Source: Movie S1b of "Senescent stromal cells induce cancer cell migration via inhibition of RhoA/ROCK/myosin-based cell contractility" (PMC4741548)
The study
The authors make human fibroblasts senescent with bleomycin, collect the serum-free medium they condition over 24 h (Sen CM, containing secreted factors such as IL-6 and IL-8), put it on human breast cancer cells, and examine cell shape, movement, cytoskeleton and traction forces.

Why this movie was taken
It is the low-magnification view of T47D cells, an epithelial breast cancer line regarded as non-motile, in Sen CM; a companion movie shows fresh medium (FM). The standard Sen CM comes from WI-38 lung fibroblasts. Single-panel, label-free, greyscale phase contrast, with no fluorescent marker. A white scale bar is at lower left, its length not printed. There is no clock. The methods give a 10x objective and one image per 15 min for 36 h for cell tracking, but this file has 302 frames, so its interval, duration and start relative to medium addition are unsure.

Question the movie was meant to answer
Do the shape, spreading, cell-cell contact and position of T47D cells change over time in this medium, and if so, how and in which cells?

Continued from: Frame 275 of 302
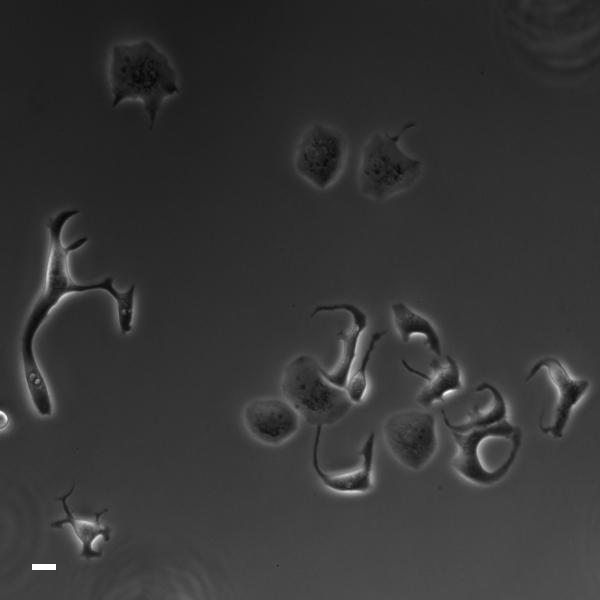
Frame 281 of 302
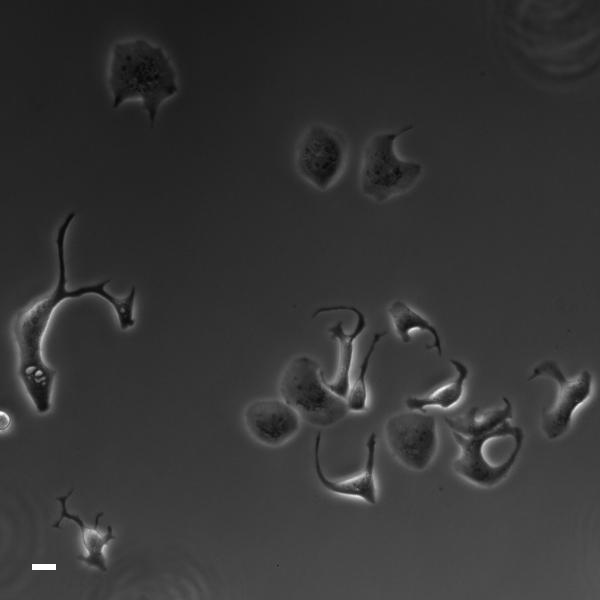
The large crescent cell carries its reversal through, so the front horn it kept becomes a tail. It absorbs the other horn's stub by frame 276, then its body moves steadily down into the former longer trailing arm. The retained horn is drawn into a thin process with little tip movement, and its fan narrows by 281. The arm's end stays put while its outer flank bulges and spreads from 279, so its persistent adhesions probably anchor the incoming cytoplasm. The clear spots already there multiply and enlarge as the cytoplasm arrives; they are probably vacuoles, perhaps macropinosomes or swollen endosomes.

In the island, the central cell contracts into a spindle and loses its apparent contact with the upper-right cell's tail around 278-279, so that meeting was transient. The right-edge cell partly refills its hollow. In the upper pair, the recovering cell hollows again on the same side, so recovery was incomplete. The small cell moves away from its tails, which now share one stalk.

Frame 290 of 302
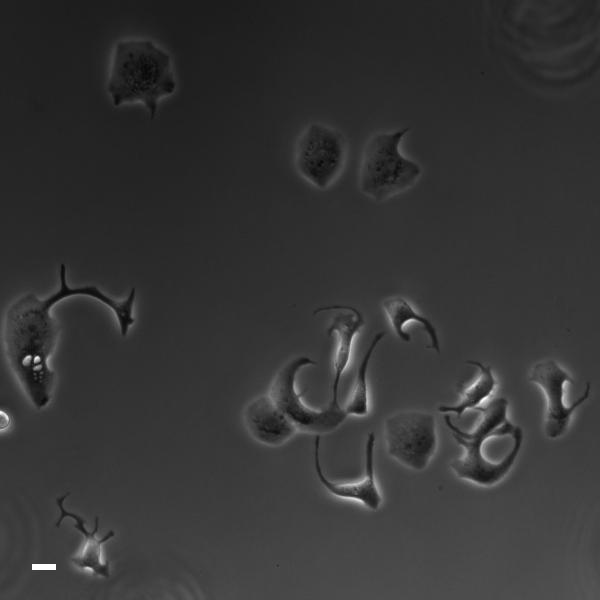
The large cell now completes its polarity reversal, as the former front horn detaches and the body spreads at the other end. The horn recoils slowly until frame 287, then loses much of its length by 290, probably as weakened adhesions slip together. The cell broadens sideways above the anchored arm end, while its vacuoles persist. The far-right cell reverses too: its curled tail fills into a fan by 285, then a hollow by 289 reduces its former front to a thin arm.

In the island, the long-flat large cell collapses between frames 281 and 283 but stays attached to its leftmost neighbour. The top cell then shifts its body away, thinning its base to a strand. The central cell moves over a scale-bar length toward the right-edge cell; they approach or touch by 287, and the latter hollows by 289. Contact could trigger contraction, but repeated solitary collapses caution against this. The upper pair's hollow cell partly refills.

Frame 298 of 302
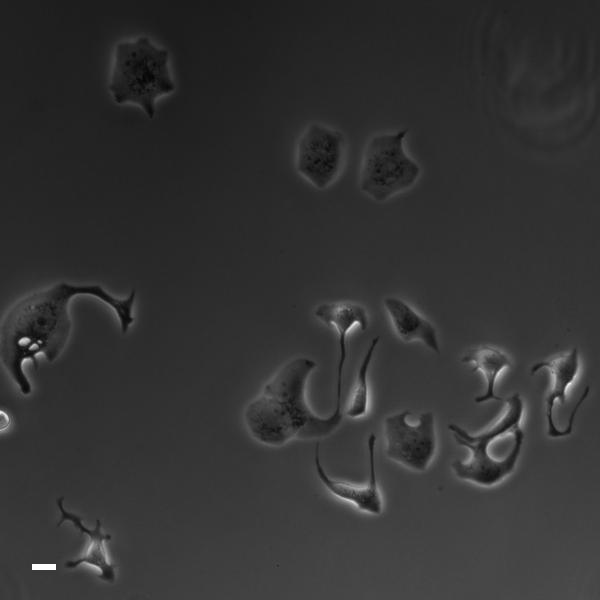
The island's cells keep trading collapse for spreading. The central cell leaves the right-edge cell: its side arm shortens, and from frame 294 it spreads a fan on the far side, drawing its base into a short tail. This may be contact-driven repolarisation, or its ordinary cycle. The top cell also fans outward, pulling its anchored strand long and thin. The upper-right cell refills by 297-298, and the large left cell flattens again beside its leftmost neighbour, so cohesion survives there.

Meanwhile, the flat polygonal cell begins to fail. A tiny clearing just inside its edge at frame 294 grows into a rounded notch by 298, probably where a few adhesions yielded under tension.

The large crescent cell absorbs its horn remnant by about 294 and spreads back toward the shorter arm, while its lower end thins and recoils slightly; its reversal was not settled. A notch in its free margin, beside the vacuoles, deepens into the lower end. The largest clear spots stay enclosed next to the nucleus and move with it, while the smallest ones fade, so true vacuoles are likelier than holes through the lamella. The far-right cell shifts away from thin, U-shaped processes that it leaves behind. The upper pair barely changes.

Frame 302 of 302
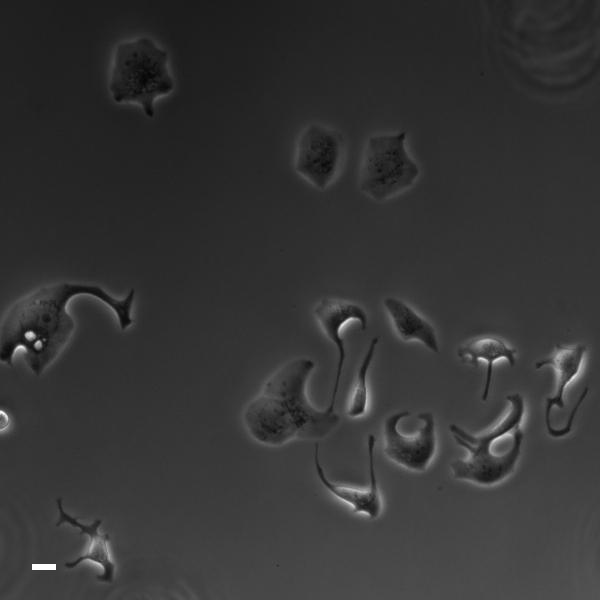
The flat polygonal cell in the island completes its turn toward collapse. Its notch deepens in every frame from 298 to 302, leaving a crescent with two curved horns while its opposite edge holds, so contraction is probably peeling back one weakened stretch of lamella between surviving adhesions.

The central cell loses its tail's hooked foot by 301-302, and the tail straightens and thins beneath a widening cap-like front, consistent with partial rear release. The top cell fills one flank and hollows the other, its strand still reaching the large flat cell. The large crescent cell withdraws its lower end while neighbouring lamella spreads past it; its two large vacuoles stay enclosed beside the nucleus. The upper pair's hollow cell refills further.

The movie ends without a settled shape. These T47D cells spread, divide, rejoin and part, and some truly migrate, but unsynchronised collapse and recovery dominate. In the fresh-medium companion (191 frames), cells flatten into discs or stay round, and no cell was seen to hollow or crawl. That favours a Sen CM effect, but it is one sparse field with few cell contacts.

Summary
T47D cells balance actin-driven protrusion, actomyosin tension, integrin grip and cell-cell adhesion; these molecular roles are inferred, since phase contrast shows only shape. At frame 1 most cells sit in small, compact islands or are round. Through about frame 115 they flatten, two islands merge, and gaps close along straight boundaries, showing working cohesion. One island cell rounds at 113-114, splits into two at 115, and its daughters spread by 121-127; a second very probable division follows at 145-151.

Sustained local collapse appears in the island from about frame 117, the far-right pair by 127, the isolated large cell by 139 (again, more deeply, from 163) and the upper-left cell from 164. Lamellae hollow inward, leaving crescents and arms, then often refill, so collapse is not death. The island recovers at frame 175 but loosens progressively by 227-266. The large cell migrates from about frame 175 to 261, then draws back and reverses between about 263 and 290. At frame 302 most island cells are separate, though the leftmost pair stays joined, and shapes are still changing.

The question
Yes: shape, spreading, contact and position all change, but differently among cells. Spreading is nearly universal (frames 1-115), except for the round cell at the left edge. Contacts form (83-115, 175), then are largely lost (227-302). Repeated collapse affects isolated and island cells alike (117-302), whereas the left cell of the upper pair stays flat after separating. The large cell travels farthest; the small spindle and the island's central cell also translocate. The fresh-medium companion (191 frames) looks very different: its cells flatten into stable discs or stay round, none was seen to hollow or crawl, and shape change fades with time, whereas here it roughly triples. This supports a Sen CM effect on collapse and movement. It does not prove one: each condition is one field, the FM field has few contacts, and neither movie gives its interval or time of medium addition.

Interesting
1. Lamellae collapse inward while arcs persist along the old perimeter (upper-left cell, 164-167 and 222-227; upper pair, 252-256). Local adhesion failure under tension could explain this. The pattern is clear; the mechanism is a guess. Image paxillin, actin and myosin with traction forces, then inhibit ROCK or myosin II.

2. Collapse becomes common only after a long spreading phase. The single-cell Sen CM movie, which has a clock, shows a similar delay: the cell stays flat for at least 10 h, then has retracted into a crescent by 11.5 h. A slow response to secreted factors fits, and stable FM cells argue against light damage or serum lack alone, but medium depletion and differences in cell density remain possible. Compare refreshed Sen CM, cytokine blockade and matched FM fields, with staggered medium addition.

3. Clear, round spots appear in the end of the large cell's trailing arm (one from about 241-243, two by 264), before the body fills it, then enlarge and stay beside the nucleus to frame 302. None was seen opening at the edge, so vacuoles or macropinosomes are likelier than holes. One FM cell starts with similar spots and loses them by about frame 41, so they are not specific to Sen CM. Combine a membrane dye, fluorescent dextran uptake and confocal sections.

